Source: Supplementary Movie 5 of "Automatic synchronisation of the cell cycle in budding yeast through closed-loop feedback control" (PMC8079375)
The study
The authors grow engineered Saccharomyces cerevisiae in a microfluidic chamber that holds a monolayer, switch the medium between methionine-rich (+MET) and methionine-depleted (-MET) by computer, and follow the cell cycle by microscopy.

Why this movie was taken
It is a characterisation of one strain without control. The strain lacks the G1 cyclin Cln3, keeps Cln1 and Cln2, and carries an extra CLN2 copy under a promoter repressed by methionine. Here the medium is +MET throughout; cells were also grown overnight in +MET. Left: phase contrast. Right: fluorescent reporter, shown in blue-green, most likely Cdc10-YFP, a septin of the ring between mother and bud, expressed in S-G2-M. The strain's red nuclear marker (Htb2-mCherry) is not shown. Plots below, over 0-1000 min: mean fluorescence (green), budding index (B.I., blue; percentage of cells estimated from the reporter to be budded) and medium input (orange). Images every 2 min, 40x objective; no scale bar.

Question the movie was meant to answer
How do cell number, reporter signal and budding index behave over time in this strain in constant methionine-rich medium?

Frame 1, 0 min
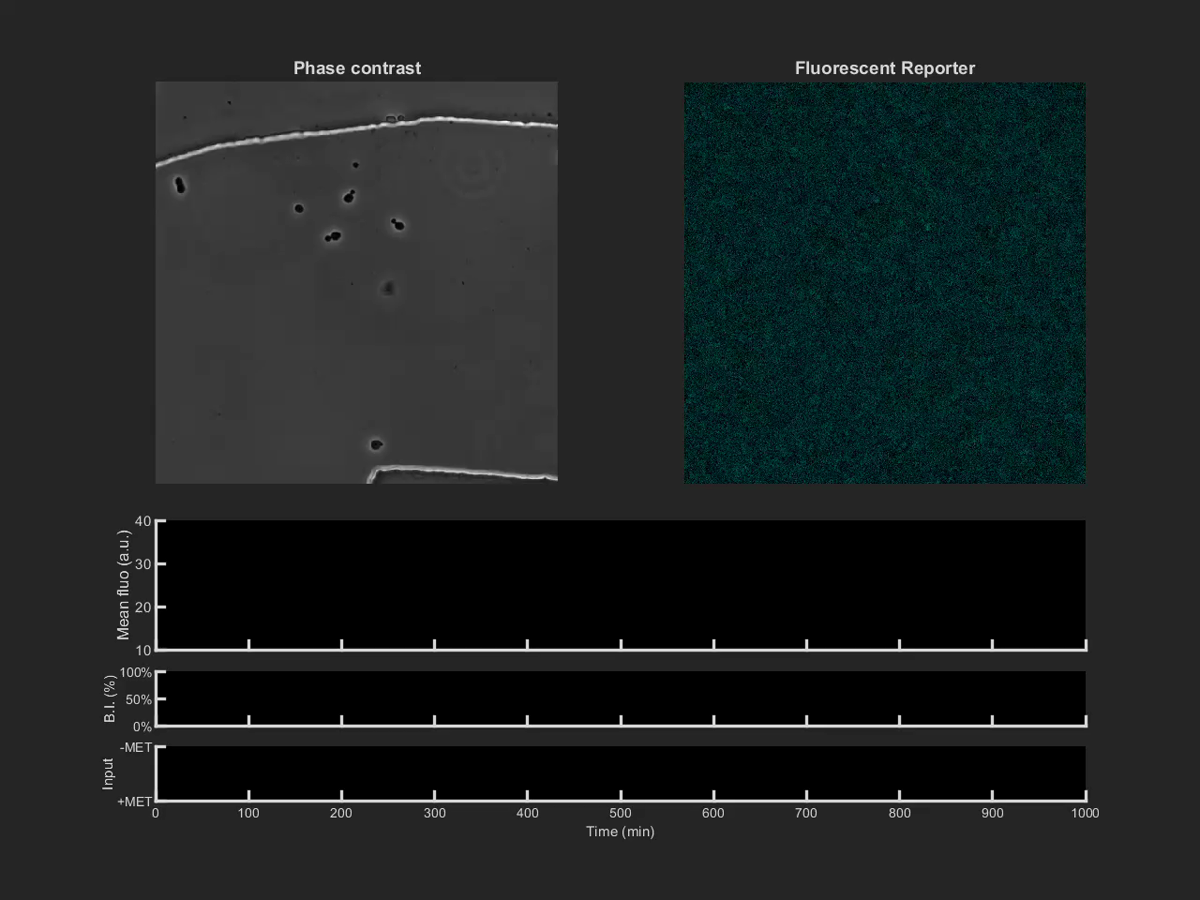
These are a handful of founder budding yeast cells, spread between the walls of a chamber thin enough to keep their descendants in a monolayer. Each cell grows in G1 until G1 cyclins bound to Cdk1 carry it through Start, the commitment to bud and replicate DNA. Normally Cln3 begins this by relieving Whi5 inhibition of SBF, which then switches on CLN1 and CLN2. Here Cln3 is missing and methionine represses the extra CLN2, so Start should depend on the native Cln1 and Cln2. From other work, cells lacking Cln3 still divide, but pass Start late and at a larger size. The movie asks whether this strain keeps cycling without the extra CLN2 and, if so, whether its cells stay out of step.

Several founders have a much smaller body attached, one is a pair of nearly equal cells, and at least two look single. The small bodies could be buds, which would put those founders past Start, or small daughters that have divided but not yet come apart. A still frame cannot decide, because septin rings, probably marked by Cdc10-YFP, cannot be resolved above background at any junction. The founders' cycle phase is therefore still open. The plots are empty.

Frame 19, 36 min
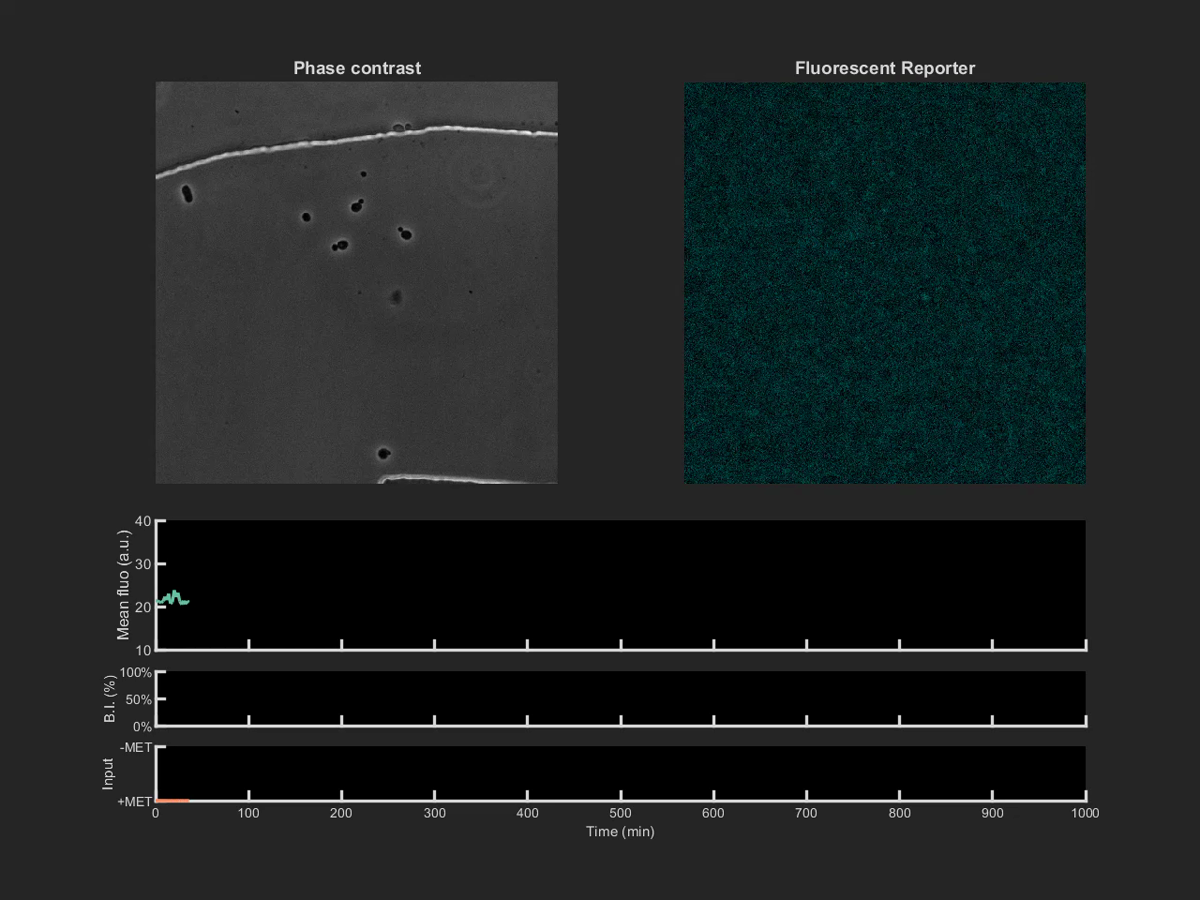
The founders are growing but have not moved visibly through the cell cycle in these 36 minutes. The larger cells widen as whole cells, by roughly 10-25% in projected area, while no new bud appears and the small bodies attached to several of them stay almost the same size. A yeast cell that has passed Start does the opposite: it sends most of its growth into the bud and the mother hardly changes. So these founders look more like G1 cells, still enlarging toward Start, with small partners that are probably daughters not yet detached. A long G1 is expected without Cln3, and recovery from overnight culture or loading could lengthen it further.

Methionine stays on, so the extra CLN2 should remain repressed. Mean reporter fluorescence wavers around 21-24 units and returns to its starting level. With no septin rings resolvable, that brief rise is more likely measurement noise than a wave of Cdc10 expression. The budding index shows no readable trace, which cannot be taken as an absence of buds.

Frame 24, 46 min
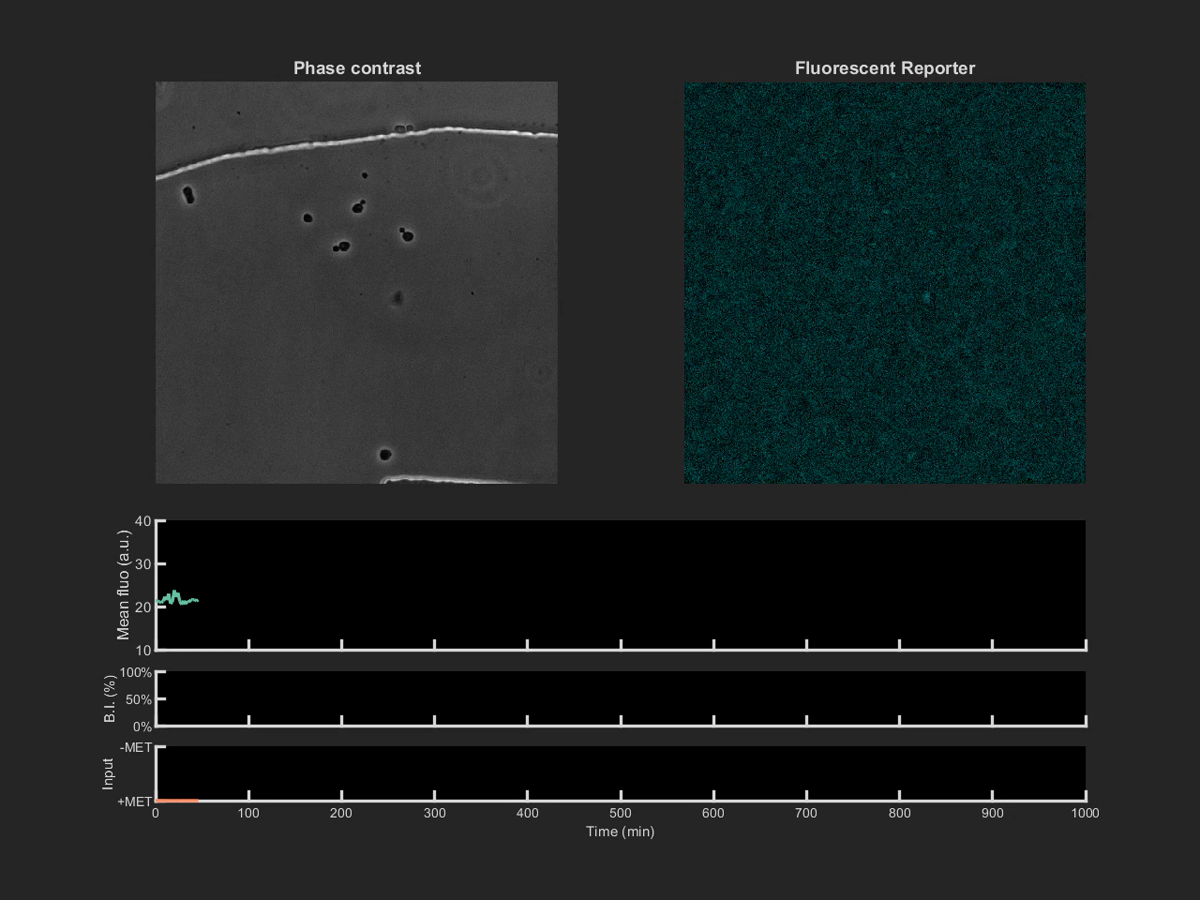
The founders still show no step through the cycle: no new bud, no separation and no enlargement of the small attached bodies. The larger cells keep widening slightly, which continues the G1-like growth of the previous 36 minutes. Ten minutes is only a small part of a yeast cycle, so the lack of budding over this interval alone says little.

Mean reporter fluorescence stays near 21-22 units, giving no sign of a wave of Cdc10 expression with the extra CLN2 presumably still repressed in +MET. The reporter image darkens briefly twice without a matching dip in the mean, so this is probably display scaling, not septin loss. The one faint spot coincides with the pale, low-contrast body below the founders, not with a bud neck. It is probably autofluorescence from a dead or damaged cell, though an out-of-focus cell is possible.

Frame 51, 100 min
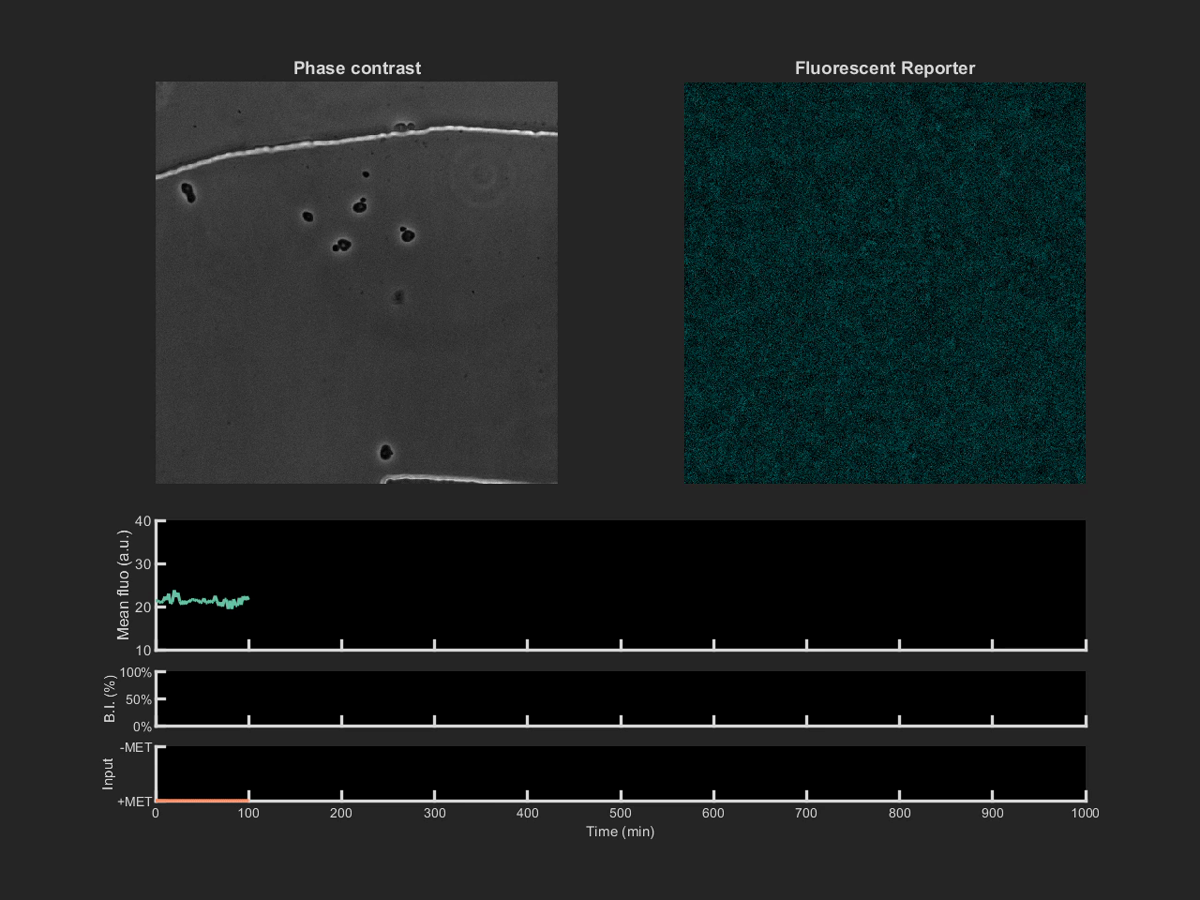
The founders are growing steadily in G1 without yet budding. Since the first minutes the larger cells have gained roughly 1.6-1.7 times in projected area, enough for about a doubling of volume, while the small bodies attached to them have hardly enlarged. The founder near the lower wall has become elongated and the pair near the upper wall fuller, but no new bud stands out, and the smallest single cell has also grown by about a third. Growth spread over the whole cell before budding is what a lengthened G1 looks like: without Cln3, cells must probably grow unusually large before native Cln1 and Cln2 carry them through Start. Recovery from overnight culture could add to the delay.

A faint reporter signal recurs at the central founders, but it covers the cell bodies, appears in the small single cell too and grows no stronger through the interval. Autofluorescence is therefore likelier than Cdc10 rings. Mean fluorescence wavers around 20-22 units, and the budding index still has no readable trace.

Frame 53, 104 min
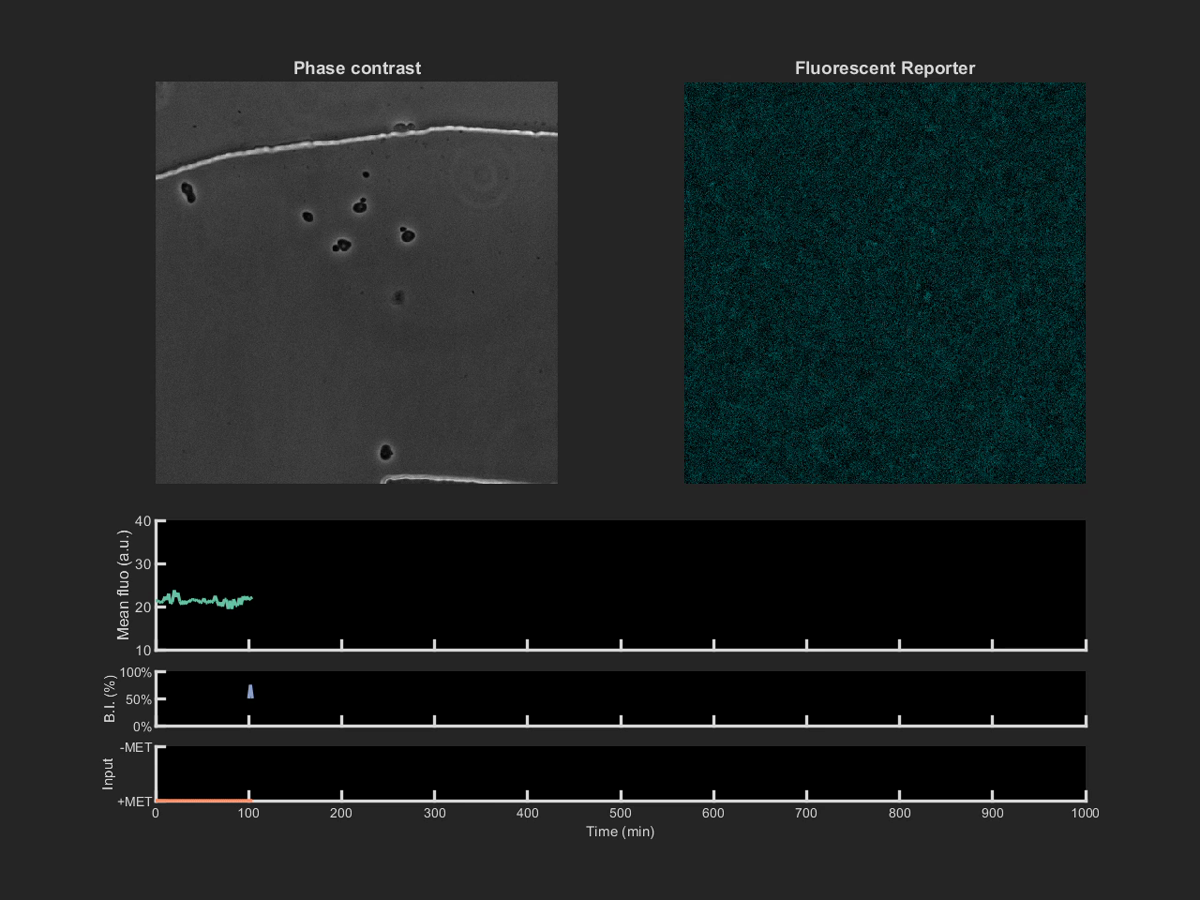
The founders did not visibly change their cell-cycle state over these 4 minutes: the enlarged cells keep their small attached partners, and no bud emerges or separates. The budding index now has its first readable values, about 50%, then 75%, then 50%. A cell cannot bud and divide again within 2 minutes, so this peak must be a change in classification. Steps of 25% would fit one cell switching category if only about four are scored. The peak coincides with a thin reporter streak in cell-free medium, probably a detector hit or passing debris, which also darkens the rescaled image and may have disturbed the scoring.

An index near 50% is hard to trust here, because no septin ring yet rises clearly above the faint signal of the cell bodies and no new bud is visible. It should not be taken as proof that half the cells have passed Start. The pale body still shows its faint signal, where autofluorescence remains likeliest. Mean fluorescence holds near 22 units, giving no sign of a shared S-G2-M wave.

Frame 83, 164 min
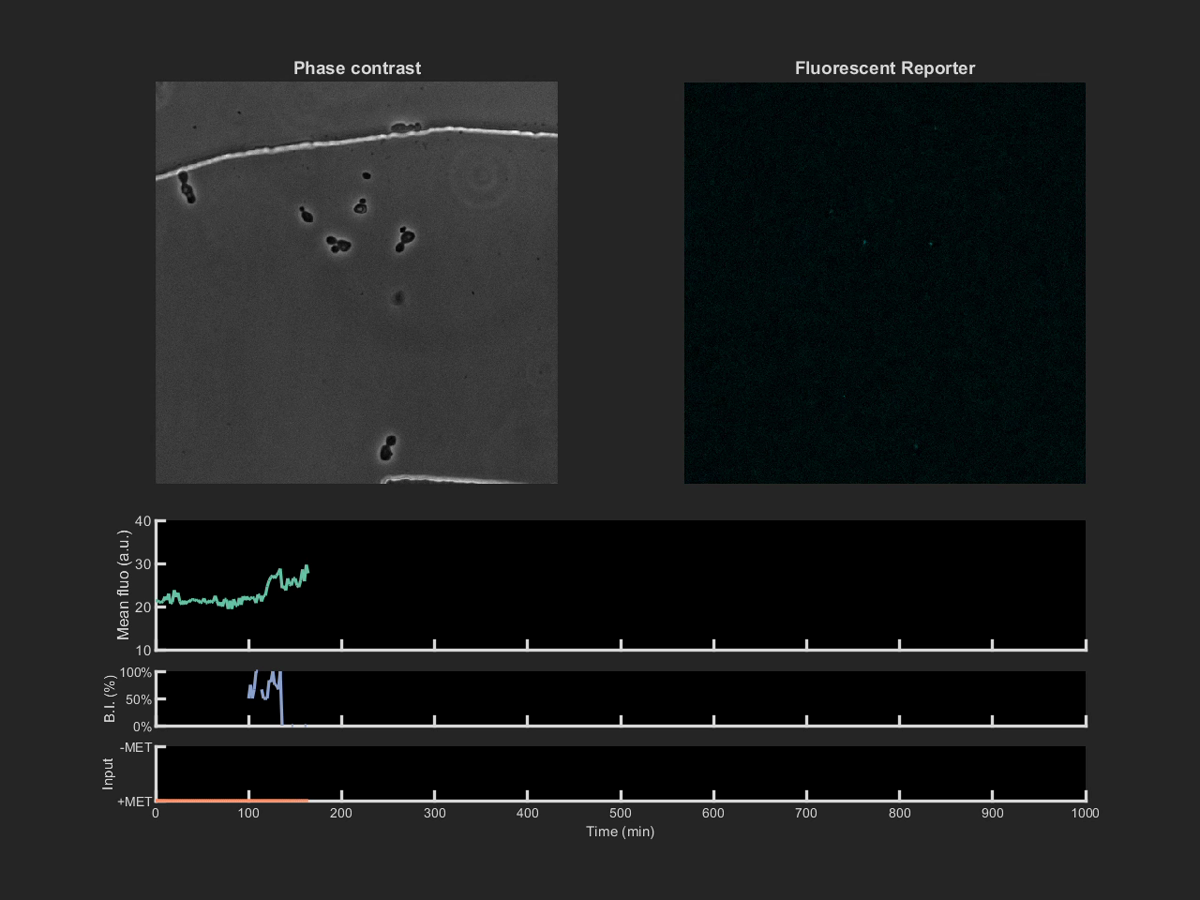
Most founders now pass Start, each after a long spell of growth. New buds emerge on the upper-wall pair at about 110 min, the lower-wall founder near 120, the lower central founder near 125, the right-hand central one near 132 and the left single cell near 142. They arise from the enlarged cells, while the small bodies attached at the outset remain small, so those were probably undetached daughters rather than growing buds. Growth then shifts into the new buds. With the extra CLN2 presumably repressed, native Cln1 and Cln2 are probably enough without Cln3. The smallest single cell is still enlarging unbudded.

One founder fails: the central cell with the topmost small partner turns granular and shrinks by about a quarter between 136 and 138 min, as if it died.

Reporter spots, probably Cdc10 rings, come up at five sites between about 106 and 138 min, several a few minutes before the bud, as known for septins at the presumptive bud site (PMC8656427). Five first buds within about 35 minutes suggest loose synchrony, perhaps from the shared overnight culture. Mean fluorescence climbs from 22 to about 28 units by 134 min, dips, then nears 29, so the darker image is display scaling. Budding index reaches 100%, then falls to 0% near 136 min while buds remain obvious, a scoring failure.

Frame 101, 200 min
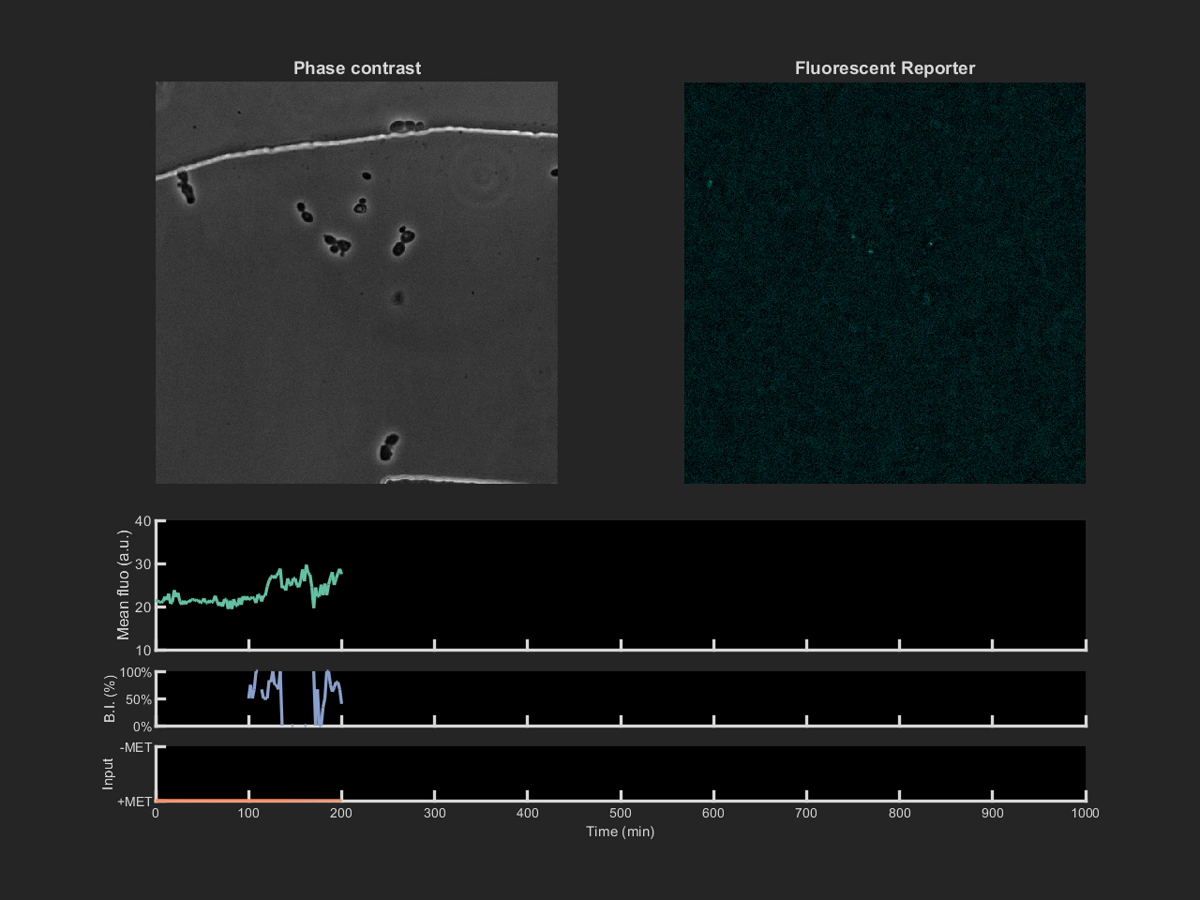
The founders are now completing their first cycle in the chamber and starting the next, with three families dividing close together. Rings fade at the upper-wall pair, the lower central cluster and the lower-wall pair between about 162 and 176 min, after roughly 50-60 minutes, as expected when septins disassemble around cytokinesis. The lower central cluster regains a spot by 182 min and a second by 194, the upper-wall family by about 188, and faint signal returns at the lower wall from about 192. New buds are just visible by 200 min on the upper-wall and lower central families. The interval between old and new rings is short, so large cells seem to reach Start quickly, presumably on native Cln1 and Cln2.

Two families run later. The left founder's bud grows nearly to mother size and its neck spot lasts until about 198 min, fading by 200. The right-hand cluster keeps its spot throughout.

Mean fluorescence drops to about 20 near 170 min and recovers to 28. The drop coincides with the near-simultaneous loss of rings, so part of it is probably real, magnified by so few cells. Budding index falls to 0% although two families still carry rings, so its full swing is not believable.

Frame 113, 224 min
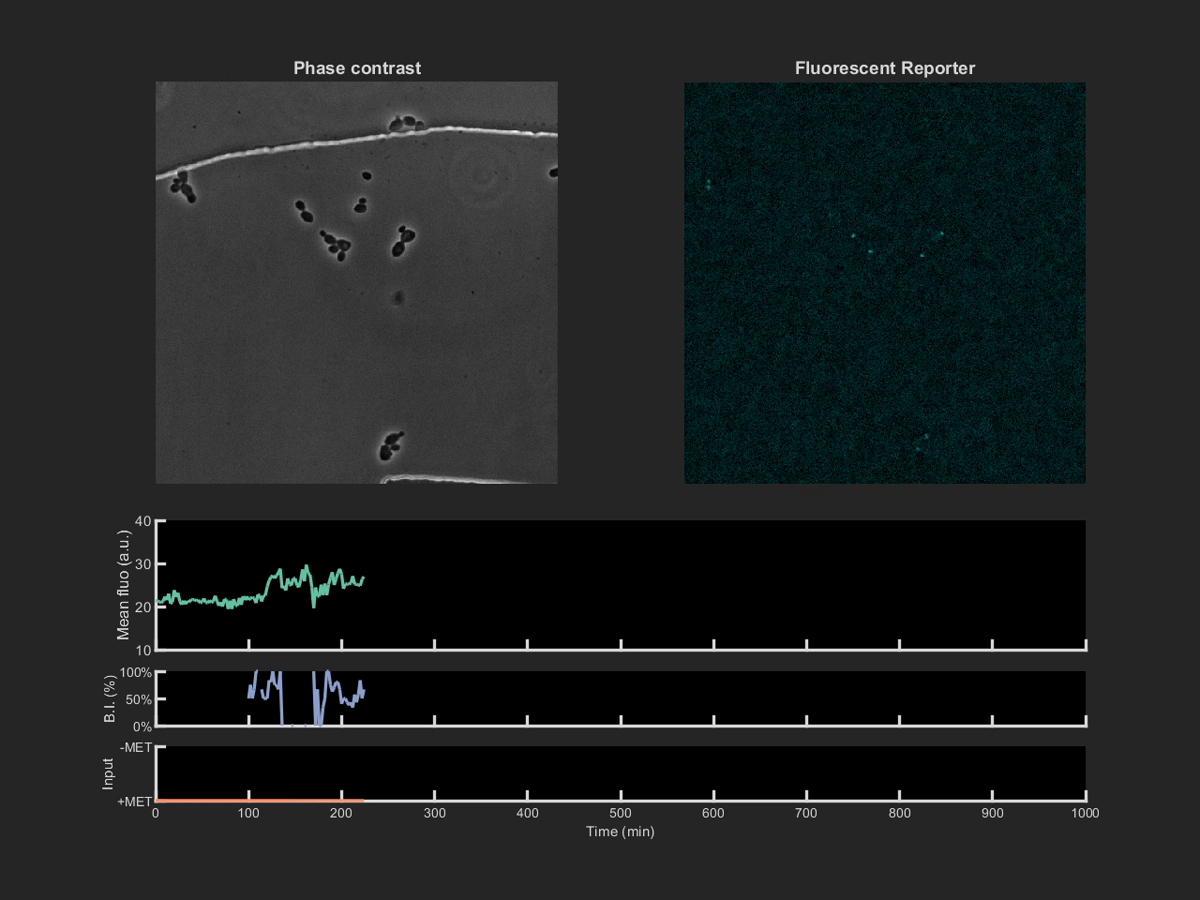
The founders and their first daughters are entering another round of budding, and one pair now shows the septin cycle clearly. In the right-hand central cluster, the spot at the junction, probably the Cdc10 ring, vanishes between 200 and 204 min, as expected around cytokinesis. A new spot then appears on the upper cell by 220 min and on the lower cell by 224. New rings within about 20 minutes imply a short G1 in both cells, even without Cln3. Their large size at division probably helps native Cln1 and Cln2 bring them quickly to Start.

In the other advanced families a founder and its first daughter also bud close together. At the lower wall, the founder has a bud by about 204-212 min and its daughter one at its tip by 214-224, each beside a spot. In the upper-left family two buds appear by about 212, and in the lower central cluster the daughter adds a tip bud within about 12 minutes of the founder's.

Near-simultaneous starts within pairs probably reflect shared ancestry rather than population-wide synchrony, since families still differ. The collapsed central founder darkens again near 208 min but stays shrunken and unbudded. Budding index dips to about 35-40%, then reaches about 80% as rings appear, but few cells are scored. Mean fluorescence stays around 25-28 units.

